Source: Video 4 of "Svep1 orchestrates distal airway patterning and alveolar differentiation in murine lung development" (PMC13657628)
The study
The authors compare lungs of normal mouse embryos and embryos lacking Svep1, and grow embryonic lungs in culture, some with added recombinant SVEP1 protein (rSVEP1), to ask what SVEP1 does as the airways form.

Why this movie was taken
It is the control for a companion movie (Video 5) of lungs given rSVEP1. A whole lung from a Svep1+/+ (wild-type) embryo at embryonic day 12.5 was dissected and placed on a Transwell insert over DMEM/F12 medium with penicillin-streptomycin, without rSVEP1. It is a single greyscale view with no panels; no fluorescent marker is described for this live imaging. The Methods give one image every 10 min over 48 h on a Keyence BZ-X800 microscope. No clock or scale bar is visible in the first and last frames, and the file appears to show each image about twice (564 frames).

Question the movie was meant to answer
How do the airways and outer shape of an untreated wild-type lung change over about two days in culture, as a baseline for the treated lungs?

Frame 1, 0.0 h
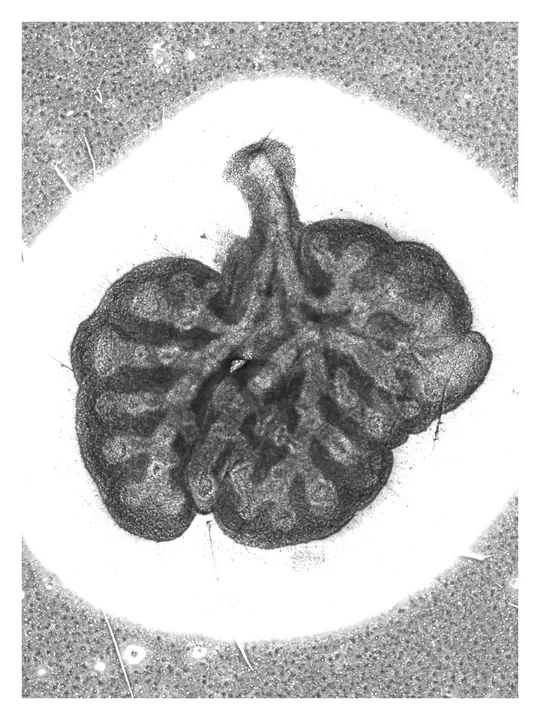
This is a whole mouse lung in the pseudoglandular stage, when an epithelial tree builds the future airways inside a coat of mesenchyme and a thin outer mesothelium. The trachea divides into two main bronchi. One side is a single lobe with an orderly row of side branches, probably the left lung; the other is split by clefts into several lobes, as expected of the right lung, with the small accessory lobe probably lying near the midline. In unlabelled transmitted light, the epithelial tubes and buds look paler than the denser mesenchyme between them.

From other work, distal mesenchyme secretes FGF10, which drives proliferation and outgrowth of SOX9-positive tips; SHH and BMP4 from the epithelium restrain and pattern that response, while airway smooth muscle, luminal fluid and matrix shape where tips extend or split. SVEP1 belongs to this matrix environment. This wild-type lung, with its own Svep1 and no added protein, shows the baseline branching against which rSVEP1 will be judged.

At the start the tree is already several generations deep. Rounded buds end short of the lobe edge, leaving a rim of mesenchyme into which they can grow. The margins are continuous and well defined, bulging shallowly along the lobes, so the explant looks intact; only the cut end of the trachea is frayed.

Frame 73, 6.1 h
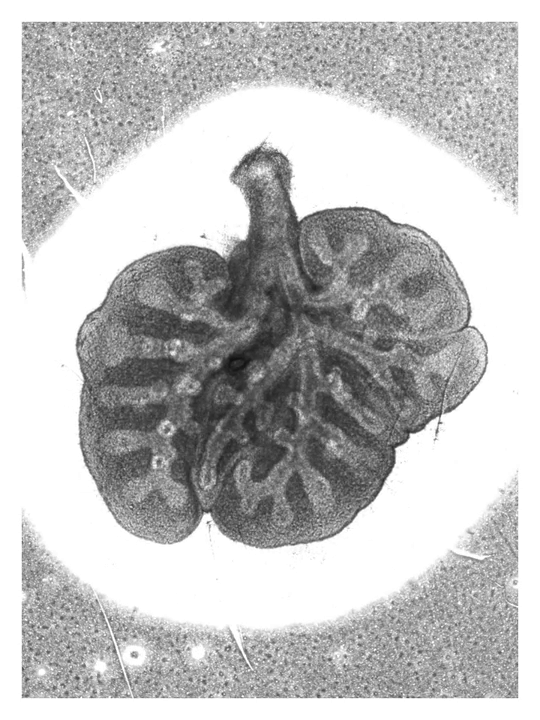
Over the first six hours the explant mainly settles onto the membrane while its epithelial tips begin to reshape. It first tightens: projected area falls by about 2% until 4 to 5 h as the side margins draw inward, then turns to expansion and by 6 h only just exceeds the start. The scalloped margins round off, the gap near the midline closes within the first hour, and the frayed cut end of the trachea draws in. Healing and tension in the mesenchyme and mesothelium after dissection probably explain this compaction. The tubes also come into view as a connected tree, perhaps because the tissue flattens against the membrane, so part of the apparent gain in branches is improved visibility.

Some remodelling looks real. In the caudal lobe of the presumed right lung, stalks now end in distinct, splayed tips, and the terminal airway of the left lobe has a forked end, consistent with early tip splitting. Along the left bronchus, a row of epithelial rings sharpens from about 3 h; these are probably dorsal or ventral branches seen end-on, with the lumen at the centre, though focus may contribute.

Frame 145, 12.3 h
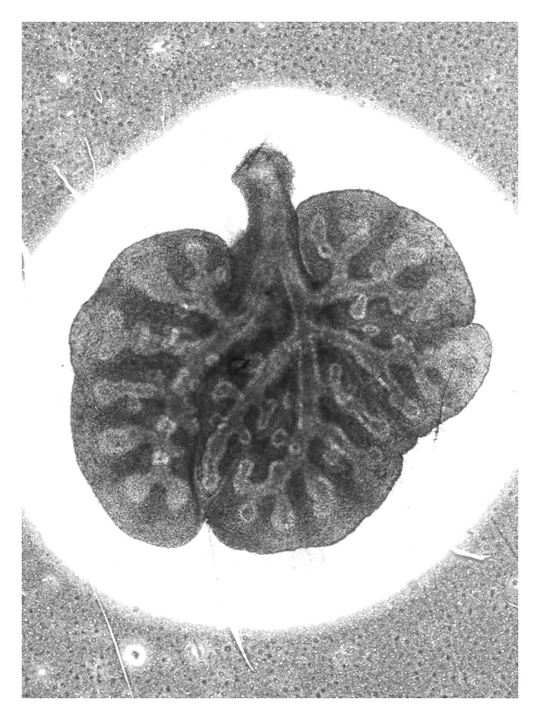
The lung now moves from settling to growth: the lobes push outward on nearly every free side, most visibly cranially, while the trachea stays about the same length. Projected area rises by about 9% in these six hours, near 1.5% per hour. Proliferating mesenchyme and epithelium probably drive this steady gain. The lobes also become denser to light while the bare membrane beside them does not, which suggests thickening tissue and makes continued flattening a poor explanation.

From about 10 h the epithelium stands out as outlined walls around an interior, and by 12 h many distal buds are rounded sacs on narrower stalks, clearest in the presumed right caudal lobe. The proximal bronchi show paired parallel walls. Fluid secretion may be opening the lumens, as in other embryonic lungs, but a change in focal plane could sharpen the same outlines.

The terminal fork of the left lobe resolves into separate rounded tips. The end-on rings along its bronchus become lobed, which supports their being branches and suggests new budding out of the plane. Adjoining right lobes press together, so their cleft narrows to a marginal notch, with no evidence of fusion.

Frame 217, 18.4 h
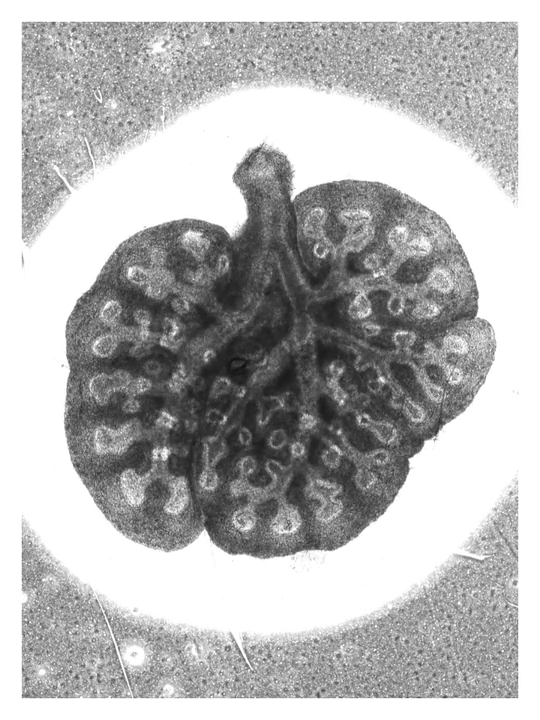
The lung now enters an active round of tip splitting in nearly every lobe. In the presumed left lobe, the broad upper lateral bud resolves into two separate rounded tips by about 13.5 h, and buds farther caudally become two-cornered from about 16 h. In the right cranial lobe, an elongated bud pinches at its waist until its ends look like separate sacs, probably still joined out of the plane. Nearby tips widen and then notch, the usual sequence of bifurcation.

FGF10-driven growth probably widens these tips, while smooth muscle, matrix or epithelial bending may set the cleft; none of these is visible here. The lobes keep expanding, by about 6%, mainly cranially and laterally. A mesenchymal rim persists beyond the tips, so the lobe margin appears to keep pace with the branches, while the trachea barely changes in length.

From about 16 h the lumens of the lower trachea and both main bronchi begin to change from one image to the next, while the tissue beside them and the bare membrane stay steady. A focal shift would affect all of them, so the first airway contractions are likely: in other embryonic lungs peristalsis begins as soon as airway smooth muscle forms (PMC4493131). Images ten minutes apart cannot give its rhythm. The walls of the right caudal bronchus blur in the same period.

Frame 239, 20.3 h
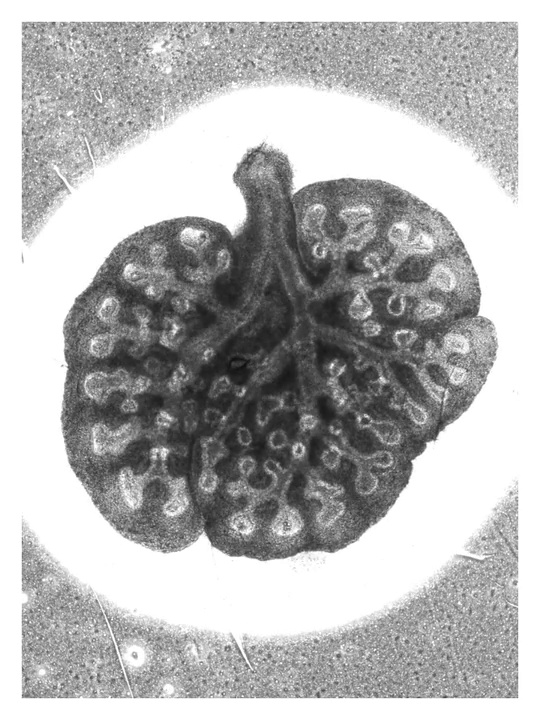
The tip-splitting round continues, and stalk tissue behind the leading tips also appears to be budding. In the presumed left lobe, small rounded outgrowths become more distinct on the sides of the cranial and middle lateral branches while their outer tips advance little. This resembles the side-budding mode known in mouse lung, although buds rising into focus could look the same. Farther caudally, a broad lateral tip that had already flattened keeps its two corners and nearly straight outer wall without deepening, so it is probably held at an early stage of bifurcation.

In the presumed right caudal lobe, one branch near the lateral edge now ends in a clearer Y with two rounded tips. These shape changes are gradual. The lobes widen only slightly and the mesenchymal rim persists, so the epithelium mostly changes shape within a slowly expanding coat; only in the last ten minutes does the whole lung stretch faster.

The fluctuation of the lower tracheal and bronchial lumens intensifies, strongest in the trachea, with little change beside them. Airway smooth muscle is therefore probably contracting more often or more strongly, which would intermittently raise luminal pressure if the cut trachea is closed.

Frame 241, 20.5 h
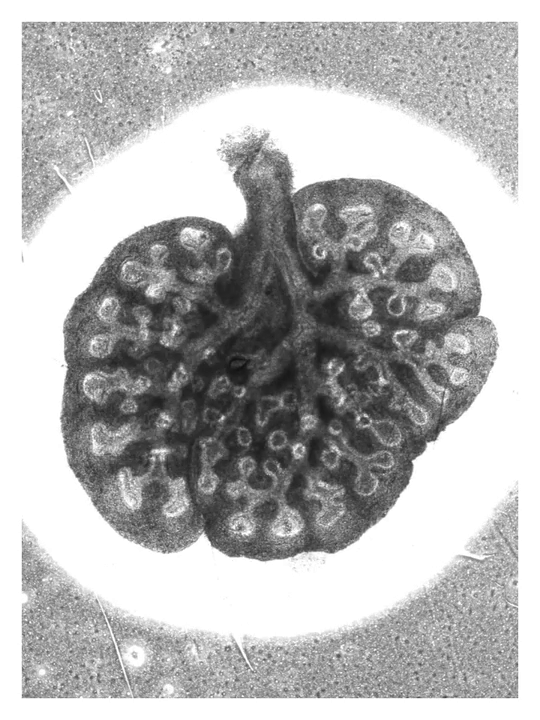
The lung appears to expel material from the cut end of its trachea: within about ten minutes a loose, granular plume emerges beyond an opening that had been compact, and the tracheal lumen turns from dark and sharply walled to pale. Growth cannot account for a change this fast. The cut end had drawn in earlier, and in other work an excised trachea closes by wound healing and seals the lumen (PMC4493131). Secreted fluid, together with the probable airway contractions of the preceding hours, may therefore have raised luminal pressure until a plug of shed cells or mucus gave way. Flow itself is not seen, and frayed tissue unfolding outward is an alternative.

The lobes do not visibly collapse. They stretch slightly, at about three times their previous rate, starting in the image before the plume appears. Epithelial outlines change in the same step: cranial buds of the presumed left lobe sharpen, while its terminal stalk and part of the right caudal airway lose definition. The cell-free membrane beside the lung also brightens and blurs then, so an optical or liquid-film change contributes and the outlines cannot be read as tube calibre. Branch pattern does not change, so no new splitting is evident.

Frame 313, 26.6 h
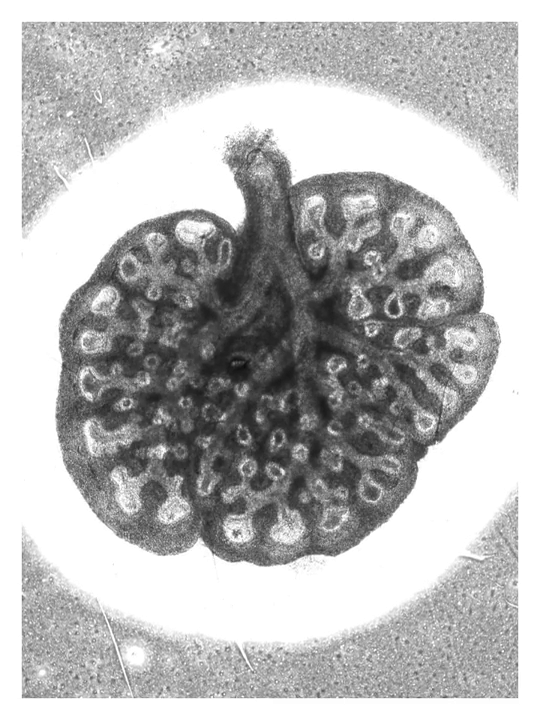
The branching round now produces its clearest results in the presumed left lobe. Its most cranial tip swells from a rounded sac into a wide, bean-shaped one, mostly by 24 h, while the neighbouring branch becomes a rosette of small rounded sacs on narrowing stalks. The tip in the middle of the lateral row changes from a bulb into a triangle with two corners from about 24 h, but one unbroken outer wall still joins them, so it has broadened without forking. The broad tip just caudal to it also keeps its two corners without separating, whereas the two sacs just cranial are already distinct tips. Neighbouring tips therefore sit at different stages; local differences in FGF10 supply, smooth muscle or matrix could explain this.

The tracheal plume spreads a little more for about two hours and then holds, so most of the release was brief. The lung's faster stretching also lasts only until about 22 h, after which the lobes grow near 0.5% per hour. Distal sacs stay open or widen, arguing against lasting deflation. Lumen fluctuation in the trachea dies down after the release, as if contractions had weakened or no longer worked against a closed tube.

More small epithelial rings appear centrally as the main bronchi fade, probably because branches are growing out of plane in thickening tissue, though focus may contribute. A mesenchymal rim remains, and the line between the right cranial and middle lobes sharpens, supporting contact without fusion.

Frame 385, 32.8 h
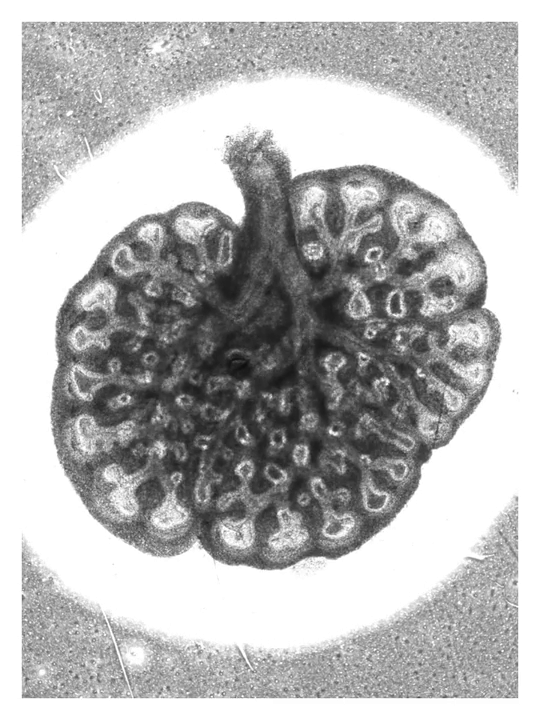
The lung starts another round of tip remodelling, and the lobe surface now begins to follow the epithelium beneath it. In the presumed left lobe, most cranial and lateral tips change from rounded sacs into wedges or anvils, broad toward the margin and narrow at the stalk. The most cranial tip spreads into two corners, and two tips in the upper lateral row widen gradually, more clearly from about 29 h. In the presumed right caudal lobe, a rounded tip becomes a crescent. These shapes suggest early bifurcation, though most have not yet separated into daughters.

The mesenchymal rim thins over several broad tips, so the margin no longer simply keeps pace everywhere. Shallow notches deepen between neighbouring tips, making the outline scalloped. Tips probably push on the thin coat while mesenchyme between them expands less; mesothelial tension is another possibility. Overall lobe gain stays small, under 4% in these six hours, and the trachea barely lengthens.

From about 29 h the lumen of the right main bronchus again fluctuates from image to image while tissue beside it changes less, so airway contractions are probably resuming.

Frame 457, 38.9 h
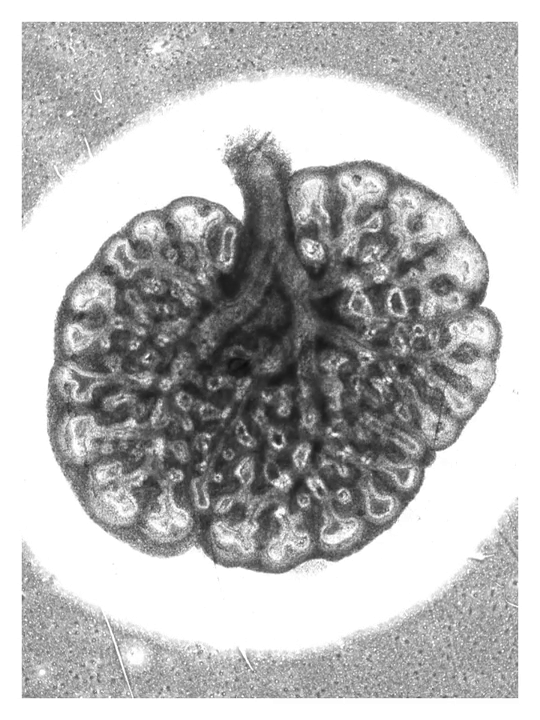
The tips that had widened now fold into daughter buds, carrying the remodelling round from broadening into clefting. In the presumed left lobe, the mid-lateral wedge starts with a nearly straight outer wall; this begins to dip at about 36 h and is clearly folded inward by 37 h, leaving two distinct corners. The terminal sac gradually loses its rounded outline and becomes lobed, and a neighbouring tip develops folds. In the presumed right caudal lobe, one tip deepens its indentations into an X-like form. Not all follow: a nearby crescent there mainly broadens into a bean, and the left lateral tip caudal to the wedge stays flat-ended.

Growth at the flanks combined with local restraint by smooth muscle or matrix probably makes these clefts; epithelial buckling within a tight coat would look similar.

Cranial scallops deepen and the margins bulge slightly, while the trachea barely lengthens, so growth remains mostly peripheral. From about 37 h the left main bronchus becomes a broader, paler band, and at about 38.7 h it narrows for a single image and reopens. The main bronchi flicker in this way while tissue beside them and the membrane stay steady, so airway smooth muscle is probably contracting around a lumen that is filling; a focal shift would not act on one tube alone.

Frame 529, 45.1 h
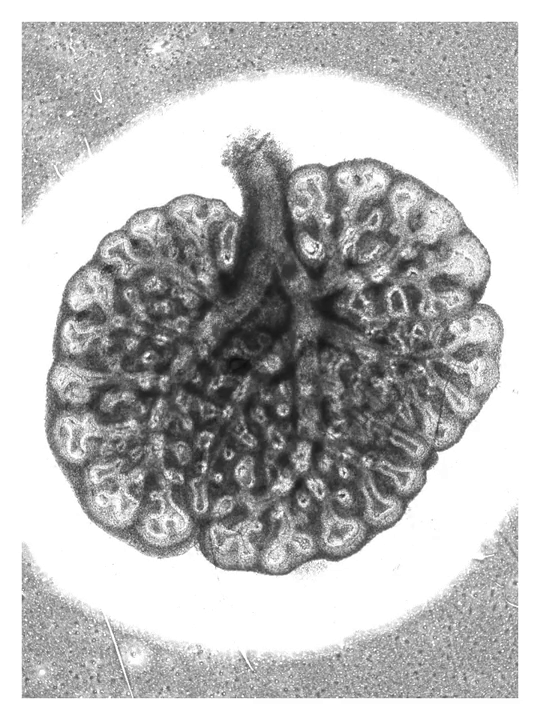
The airways now contract repeatedly. The left and right main bronchi, the right caudal bronchus and several branch stalks pinch shut or dim over short stretches in one image and reopen in the next, while the mesenchyme beside them and the membrane stay steady. The dark gap sits at different places along the tube, which fits peristaltic waves of airway smooth muscle, as described in other embryonic lungs, where they move luminal fluid and stretch the end buds (PMC4493131, PMC9901166). Between pinches the left bronchus stays paler and broader than before 36 h. Ten-minute sampling cannot give the rate or direction of the waves, and the muscle is not labelled.

The presumed left lobe carries its clefts deeper. The flat-ended lateral tip finally bends its outer wall inward from about 42 h until its lumen is kidney-shaped. The forked tip just cranial to it rounds into a curled sac, the terminal sac gains internal folds, and a small hooked outgrowth appears on that sac's stalk by about 45 h. In the presumed right cranial lobe, the tip beside the trachea changes from a broad tube into a lobed one. Epithelial growth probably continues at the flanks while the cleft stays restrained. Curling may instead reflect buckling in a confined coat, and few daughters have clearly separated.

Scallops sharpen along both cranial margins, while lobe area rises only about 1% and tracheal length barely changes, so late growth goes mainly into peripheral folding.

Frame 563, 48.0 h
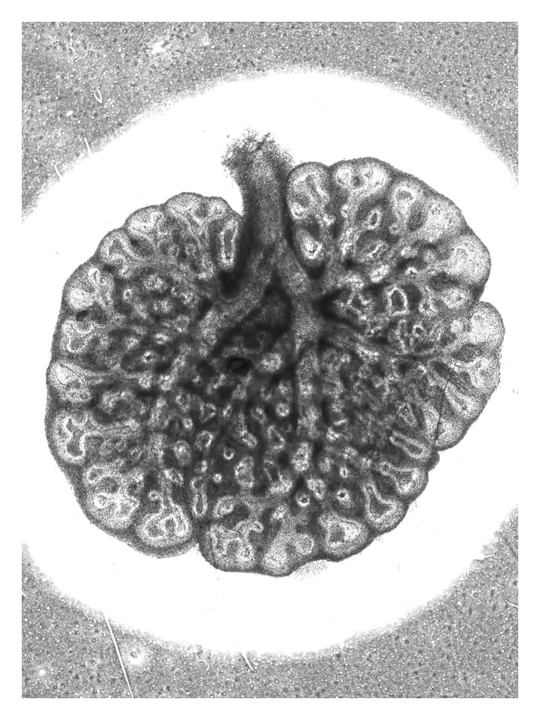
The explant ends the two days still remodelling its tips, with under 1% further gain in lobe area. In the presumed left lobe, the kidney-shaped lateral tip folds further at its inner corners, and the terminal sac's infoldings become more intricate. The small hooked outgrowth on that sac's stalk becomes sharper by 46 h; it may be a side bud, though a wall fold coming into focus would look similar. In the right caudal lobe, a tip near the cleft with the left lobe becomes more deeply lobed. Growth confined by the thin coat probably favours folding, but proliferation and tension are not measured here.

The margins and plume barely change. Airway contractions continue to the end: the left bronchus shows a dark gap at about 46 h and the right main bronchus pinches near 46.3 to 46.5 h, each reopening within an image or two. The proximal airways are thus mechanically active while the distal tips fold, but the movie does not show that one causes the other.

As a baseline, this wild-type lung shows steady expansion, repeated peripheral tip splitting, airway contraction and late scalloping. Since many final folds have not separated into daughters, comparison with rSVEP1 should distinguish folded tips from completed branches.

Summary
The embryonic lung builds airways by growing and splitting epithelial tips inside mesenchyme and a thin mesothelium. In other work, mesenchymal FGF10 drives tips outward, while SHH, BMP4, smooth muscle, luminal fluid and matrix shape them; none is labelled here. For 4 to 5 h the explant tightened by about 2%: margins smoothed, the midline gap closed and the tree became easier to see. The lobes then expanded, mainly cranially, fastest from about 5 to 14 h (near 1.5% per hour), while the trachea barely lengthened. By 12 h distal buds had rounded into outlined sacs, and from about 13 h many became paired or lobed. From about 16 h the trachea and main bronchi fluctuated as if contracting; at 20.5 h the tracheal end abruptly released or unfolded a granular plume and this activity waned. Tips continued to widen and divide to 27 h, and central epithelial rings multiplied, probably branches growing out of plane. From about 29 h many tips broadened, the mesenchymal rim thinned and the margin became scalloped. From 36 to 48 h tips clefted and folded with few clearly separated daughters, lobe growth slowed, and the bronchi pinched and reopened repeatedly, probably by peristalsis.

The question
Untreated wild-type airways progress from simple buds (0 h) to paired and lobed tips (18.4 h), then to broad, folded peripheral tips around a crowded centre (38.9 and 48.0 h). Projected area grows by roughly 40% from its early minimum, mostly cranially, with steadily declining speed and only about 3% gained after 38 h. The outline first smooths (18.4 h), then scallops over individual tips (38.9 h), while adjoining lobes press together without evident fusion. The movie answers the descriptive question clearly for shape, but only partly for branching: overlap, focus and early settling prevent a reliable branch count, and this is one lung without a scale. It cannot show what SVEP1 does; that needs Video 5 and replicates.

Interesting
1. The bronchi contracted intermittently, from about 16 to 20 h and strongly after 38 h. The tracheal plume at 20.5 h followed the first bout. A sealed cut end (PMC4493131) may have yielded to pressure from contraction and secretion. Local pinching is clear late in the movie; pressure release is speculative, since the lobes did not collapse and the optics changed in the same image. Faster imaging with luminal dye, a smooth-muscle reporter, tracheal ligation and contraction blockers would test whether pressure affects branching.

2. Tips folded late while lobe gain slowed (38.9 to 48.0 h). The thin coat may confine epithelial growth, causing buckling instead of completed splitting. The folding is clear; the cause is uncertain. Cutting the mesothelium, labelling proliferation and imaging E-cadherin in 3D would test this.

3. Neighbouring left-lobe tips split on different schedules: one lateral pair was separate by about 13.5 h, the next tip folded inward at about 37 h, and the flat tip beside it only from about 42 h. Local FGF10, smooth muscle or matrix may set the timing. I am fairly sure of the asynchrony, not the cause. Live smooth-muscle and Fgf10 reporters, with local FGF10 beads, would test it.

